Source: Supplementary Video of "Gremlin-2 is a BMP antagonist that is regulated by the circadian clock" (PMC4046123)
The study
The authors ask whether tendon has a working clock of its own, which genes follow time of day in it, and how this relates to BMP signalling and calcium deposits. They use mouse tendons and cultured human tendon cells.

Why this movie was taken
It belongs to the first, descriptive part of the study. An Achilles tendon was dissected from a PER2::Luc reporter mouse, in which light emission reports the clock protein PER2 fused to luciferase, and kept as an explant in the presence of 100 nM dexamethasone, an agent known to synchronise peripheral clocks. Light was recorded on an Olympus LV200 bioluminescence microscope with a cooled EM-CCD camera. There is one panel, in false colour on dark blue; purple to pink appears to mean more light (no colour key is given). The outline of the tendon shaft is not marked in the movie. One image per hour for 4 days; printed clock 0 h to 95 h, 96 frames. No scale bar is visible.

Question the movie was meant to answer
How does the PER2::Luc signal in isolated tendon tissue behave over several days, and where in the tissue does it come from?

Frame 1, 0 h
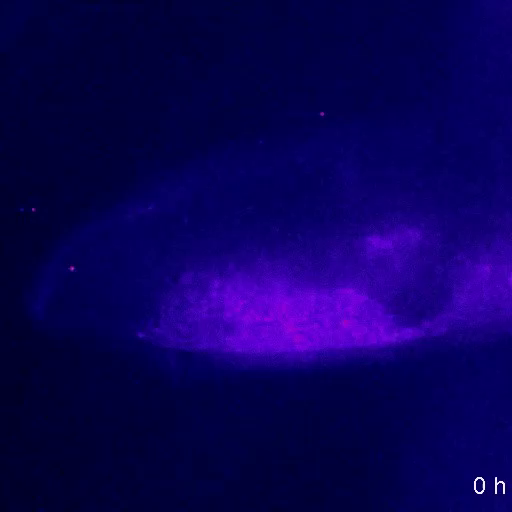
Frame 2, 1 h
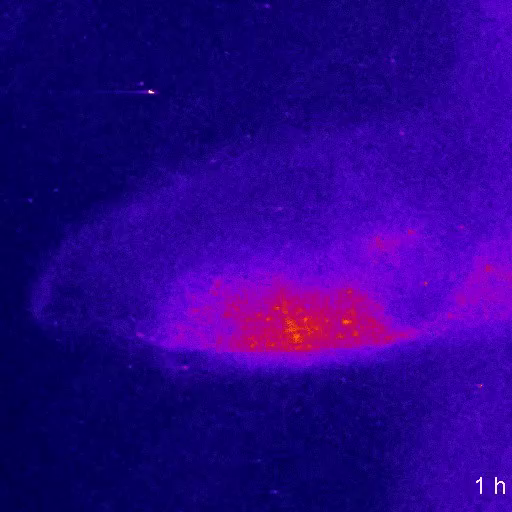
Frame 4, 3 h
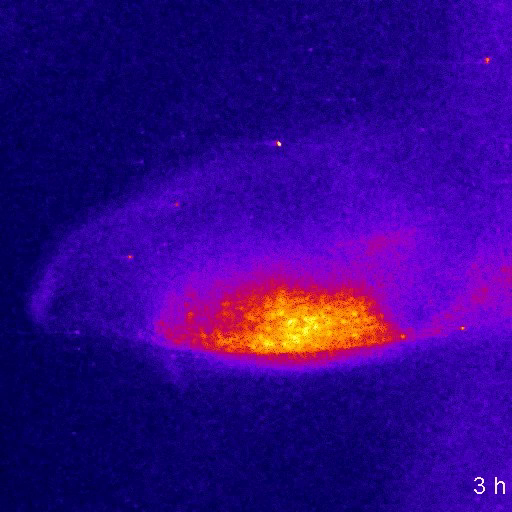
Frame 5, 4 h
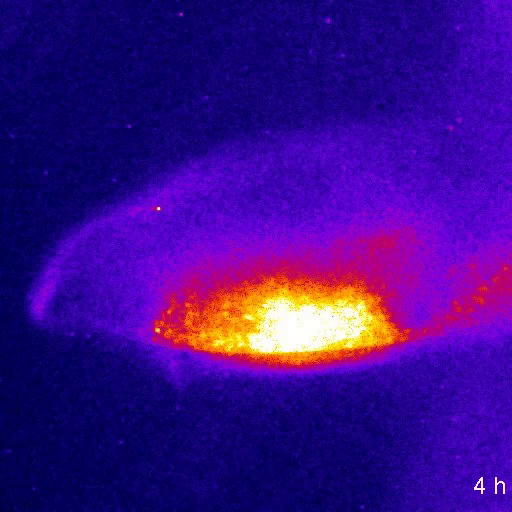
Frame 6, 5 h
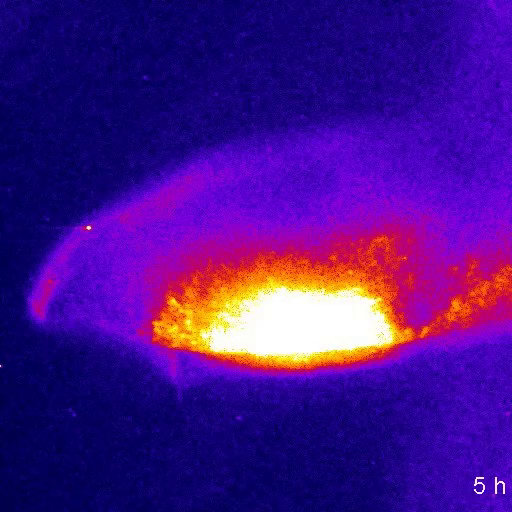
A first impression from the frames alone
The centre-first order may already exist in the first hours, before the first wave has formed. Seen: between 1 and 2 h the centre of the core brightens, while the stretch beyond the gap and the tapering end look slightly dimmer. The stretch is still weak at 3 h and clearly climbs only at 4 to 5 h. The centre therefore seems to turn upward about 2 to 3 h before the stretch, much like the lag at later troughs. My notes called the stretch unchanged here and the first wave nearly simultaneous, but the core's first crest was saturated, so its lead at that crest was never tested. Inference: the lag may come from tissue organisation present at dissection, or from unequal responses to dexamethasone, rather than from clocks drifting apart after a perfect common reset. A dimming region is hard to explain by luciferin entry alone. The 0 to 1 h display step limits the evidence to 1 h onward.

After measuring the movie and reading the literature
Part of the tendon starts glowing slightly later
In one cultured mouse tendon, light from a clock protein turns upward about one hour later in a side stretch than in the bright centre, but a leftover fading signal could cause much of this, and the clear multi-hour delay only appears a day later.

What cannot be tested comes first. There is one explant, with no untreated control, no recording before about 3 h after dexamethasone, and a clipped core crest. Timing can be described; cause cannot.

The reader saw the bright centre begin to brighten while a stretch across a gap still faded. That is partly right. After converting the colours to an intensity index, 34 of 42 stretch tiles fall between clock 1 and 2 h, against 2 of 60 core tiles. The outer stretch drops from 60.3 to 55.9, well above noise, and the tissue moves by no more than half a pixel. The near stretch is almost flat on average, and both candidate tapering ends rise. The first minimum comes at about 1.0 h in the centre and 1.9-2.0 h in the stretch. The lag is about one hour, not two to three.

Does the later centre-first order already exist? Only weakly. If the first frame's dimmer background is a simple scale change, nearly all tissue was fading from 0 to 1 h. A region with a large fading part and a slow rise reaches its minimum later even when every region rises together. First-trough time tracks the size of the initial fall (rho 0.77), and the early samples fit with no lag plus decay, though with few points. A patch above the gap has a late first trough but an early first crest, so trough order alone is not wave order. Yet that patch is late again in the second cycle, which counts against dismissing it.

The first crest points to a small real delay. The unclipped arc crests at 10.2-10.3 h and the stretch at 10.8-11.2 h; 38 of 42 stretch tiles crest after the arc, and fits with decay allowed prefer 0.5-0.75 h, weakly so for the near stretch. The comparison with the core itself rests on scattered light.

The lag then grows. Against the core centre it is 2.6-3.3 h at the second trough, 3.5-4.4 h at the second crest and about 5 h at the third trough, and smaller against the left core. Most of the later order thus develops after the first wave. A small early difference and later drifting apart can coexist; the early lag does not replace drift.

The source paper does not report regional timing in the passages, Figure 1, Figure 6 or supplement parts read. Hot pixels place movie 0 h about 3 h after dexamethasone by the figure's labels. Phase differences between parts of one organ at the first peak are known for left and right atrium. What remains is a thin tendon example.

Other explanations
1. A true regional lag of about 0.5-1 h already in the first wave, which then grows (about 35%). It can coexist with a fading signal.
For: lag fit with decay allowed prefers 0.5-0.75 h, and 38 of 42 stretch tiles crest later than the arc; trough-1 map correlates with troughs 2 and 3 (rho 0.58 each).
Against: weaker trough 1-crest 1 correlation (rho 0.23) and trough 1-crest 2 (rho 0.20); the patch counterexample; shared scattered light.
Organisation at dissection and unequal response to dexamethasone cannot be separated: recording starts about 3 h after dexamethasone by the figure labels and there is no untreated explant.

2. The full 2-3 h lag already exists at 1-5 h (the reader's strong form; about 5%).
Against: trough lag about 1 h; no stretch tile of 42 has its minimum at 3 h; crest lag 0.5-1.2 h.

3. Luciferin entry or warming alone (about 3%).
Against: 34 of 42 stretch tiles dim while 58 of 60 core tiles rise. A handling transient on top is not excluded.

4. Drift, focus, display or noise (about 2%).
Against: shifts at most 0.5 px, steady background from 1 to 2 h, and a drop in the outer stretch well above noise. A small local focus change at the right edge is not fully excluded.

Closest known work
Nearest opened: PMC3479129 (passages), mouse atrium PER2::LUC. First-peak timing depends on time of culturing, the clock is not simply reset by culturing, and the right atrium peaks about 2 h after the left. Same: parts of one organ differ in phase at the first peak in culture. Differs: heart, separate explants, photomultiplier. Left as new: the early and growing lag mapped inside one tendon explant, n = 1.

PMC4961434 (passages): PER2::LUC imaging of heart ventricle explants; clustered initial phases among random small regions. Same: regional imaging within an explant. Differs: synchrony is the point; no mapped early lag in the passages read.

PMC6529331 (passages): tail tendon Per2::luc, dexamethasone, luminometer; no regional timing in the passages read.

PMC5446006 (intervertebral disc) and PMC4638193 (cartilage): seen only as search abstracts, not opened.

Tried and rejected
- Halo strip below the core as stand-in for the clipped core crest: it crests at 38.8 h versus 37.1 h for the core in cycle 2, so not faithful.
- Core brightness extrapolated from scatter: inconsistent heights (about 250 to 730) though crest near 9-10 h; used only as a rough timing guide.
- The core's fitted first crest (7.1-7.7 h) and tile counts of crest 1 against it: meaningless because of clipping.
- First-rise lag fits in a check: degenerate (1-2 points), discarded; redone with fixed samples in a check (which then stopped at an error; drift completed) and over a wider lag range in a check.
- Flank midpoints: the core midpoint depends on the level used because the top is clipped; not used for lag.
- Cycle 4 extrema: too noisy.

